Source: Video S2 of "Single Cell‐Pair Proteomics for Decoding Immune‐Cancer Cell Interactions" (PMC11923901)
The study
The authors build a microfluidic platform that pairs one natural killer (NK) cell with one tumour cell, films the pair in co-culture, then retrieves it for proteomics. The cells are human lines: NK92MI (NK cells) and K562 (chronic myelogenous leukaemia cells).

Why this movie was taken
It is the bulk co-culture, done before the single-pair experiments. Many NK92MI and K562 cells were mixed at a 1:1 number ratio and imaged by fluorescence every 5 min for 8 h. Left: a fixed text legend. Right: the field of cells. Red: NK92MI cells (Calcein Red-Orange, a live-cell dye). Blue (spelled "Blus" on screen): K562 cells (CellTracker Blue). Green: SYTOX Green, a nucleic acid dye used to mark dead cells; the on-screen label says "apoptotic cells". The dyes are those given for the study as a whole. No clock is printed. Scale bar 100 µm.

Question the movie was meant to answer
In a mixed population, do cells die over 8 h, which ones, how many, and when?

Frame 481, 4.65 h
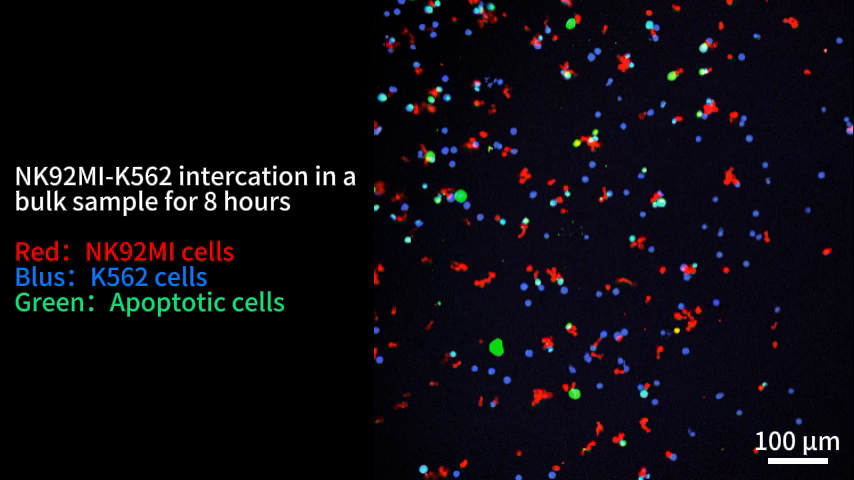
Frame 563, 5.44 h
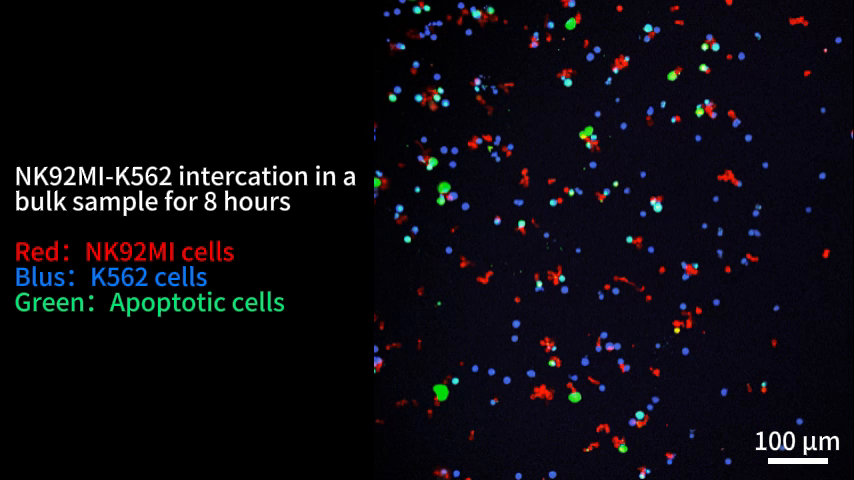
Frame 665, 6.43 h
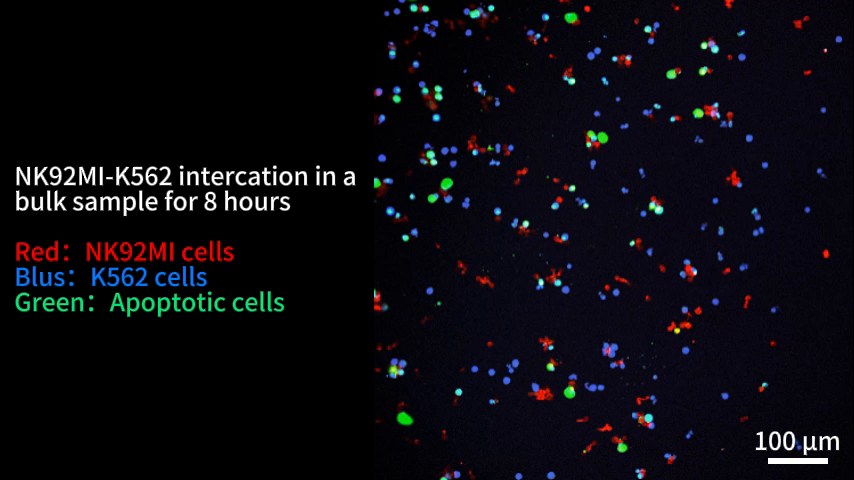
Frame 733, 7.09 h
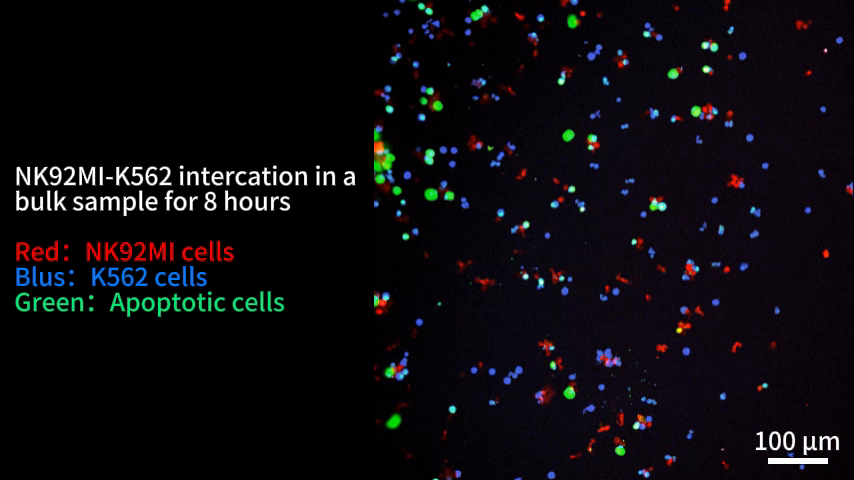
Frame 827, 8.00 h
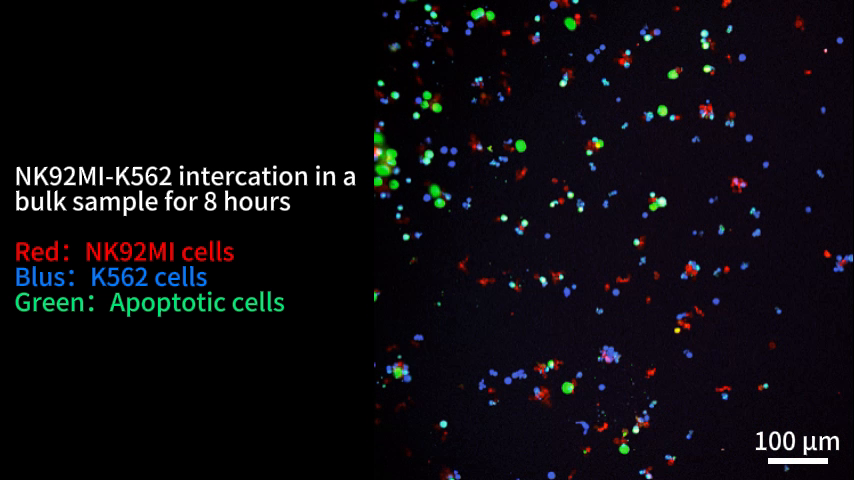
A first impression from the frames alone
NK cells arriving late from outside the field look brighter in calcein than long-resident neighbours. Frames: resident NK cells on the left are dim and frayed by 6 h, yet the NK material carried in at the left edge is strongly calcein-positive, and the aggregate core near 7.1 h is among the brightest calcein in the late field. Inference: these arrivals may act as an accidental control that was not illuminated. If so, light exposure in the imaged area (bleaching or phototoxicity) contributes to calcein loss, which weakens my earlier argument against bleaching. It would also matter for whether late K562 fragmentation is partly light-induced. Stacked cells in a thick aggregate, or better survival inside clumps, could also make the core bright.

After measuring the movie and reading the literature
Late-arriving killer cells look brighter than neighbours
In five of six clear cases, natural killer cells entering the picture late look redder than nearby cells that had been there for hours, but four of the five are mixed clumps, the right-edge case goes the other way, and image jumps and a clipped display mean the movie cannot show whether light caused it.

The tests that would show a light effect (raw unclipped red, known scan area, never-lit fields) cannot be run here, and the one clear right-edge entry goes against it. What stands is the observation; its cause is untested.

The first reader saw that NK cells carried in late at the left edge are redder than NK cells long present there, and asked whether the newcomers are an accidental unlit control. I compared each clear late entry with objects present since before 2 h within 50 px in x. Five of six beat every such resident: three left groups (248, 210, 117), the left aggregate core (255, clipped) and one single-sized entry at the top (222 against a maximum of 218). The right-edge entry (218) does not; its four neighbours have a median of 240. Matching for area changes little: the small group beats 8 of 9 and the top entry 18 of 19, the right entry 0 of 2. Four of the five bright entries are groups, and too few grouped residents exist to match them.

Three features spoil a light-dose test. Red is clipped at the start. The movie has seams: around 4.63 h the same left objects fall to 0.58 of their summed red, against 0.95 at the right and 1.00-1.03 at a control time, while K562 cells at the right brighten. Refocusing or changed lighting is my inference. And resident brightness late on rises from 70 at the left to 252 at the right, which a uniform dose does not predict without unequal gain or clipping.

Several results go against my ordinary reading. Shading cannot explain a local difference. Area does not explain it. Residents are not less sharp than arrivals. Five of six entries fade after entry, as bleaching would predict, though leakage would too. Group B does not decide: peak kept 0.77 against 0.40 for residents, summed red 0.44 against 0.37.

The paper does not discuss calcein loss in the passages searched. Its lone NK cells stay red for 8 h (Figs 2b, S3a). Fig S5 '6 h' already holds the aggregate that enters the movie at 6.9 h and looks identical to '7 h', so hours are uncertain. A related assay assigned about half of calcein loss over 4 h to bleaching (PMC2980494).

I commit to an ordinary mix of imaging steps, clipping, dye loss in residents and compact groups among arrivals (about 55%). Light as main cause: about 20%. Any link to K562 fragmentation was not tested.

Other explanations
R1, less light received (bleaching or photodamage of residents), as main cause of the excess: about 20%; as some contribution to the red decline of the field: about 50%. For: 5 of 6 entries beat nearby residents, including one single-sized; 5 of 6 fade after entry; calcein bleaching can be large in such assays. Against: the right entry is dimmer than 3 of 4 residents lit for 8 h and 0 of 2 after area matching; residents at x>650 stay at pk 229-252 after the full dose, though clipping weakens both; lone NK cells stay red over 8 h in Fig S3a. Group B keeps 0.77 of its peak against 0.40 for left residents over the same interval, but its summed red falls alike (0.44 v 0.37), so it does not decide. Whether off-view cells were unlit is unknown.
R2, dye leakage or death in residents, with healthier cells among arrivals: about 20% alone. For: NK cells there are frayed and corpses common. Against: no independent NK viability measure.
R3, green or blue spill into red: about 5%. Pure green corpses show almost no red inside and the tracking measure subtracts the larger of green and blue; pk itself is raw red, so overlap in the aggregate core cannot be fully removed.
Link to late K562 fragmentation: not tested.

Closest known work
PMC2980494 (opened), nearest: calcein-labelled targets and NK cells in microwells. Calcein leaks from dying cells; intensities corrected with non-dying cells; bleaching put at about 50% of the intensity loss over 240 min, from targets in wells without NK cells (n=59). Same: bleaching and death both lower calcein in time-lapse killing assays. Differs: target cells, not NK cells; no comparison of entering with resident cells. Left as new: only the use of entering cells as a rough control, which is confounded here.
PMC4820656 (opened): NK cells in Calcein Red-Orange; hydrolysed dye leaks only slowly. No light-dose test found.
PMC5562680 (opened): NK-92MI in calcein red-orange, 15 h time-lapse; no bleaching passage found.
PMC5472168 (BaSiC) and PMC7871415 (bleach correction): search results only, not opened.

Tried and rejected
Top-edge entries from a masked tracker (withdrawn, redone). Focus height of arriving groups (sharpness gave no support). Object area alone (area-matched residents still dimmer; dim resident clusters). Matching for grouping (too few residents). Green spill into red. Decay of group B as a bleaching test (peak and summed measures disagree). Pair movie as bleaching control (red clipped).

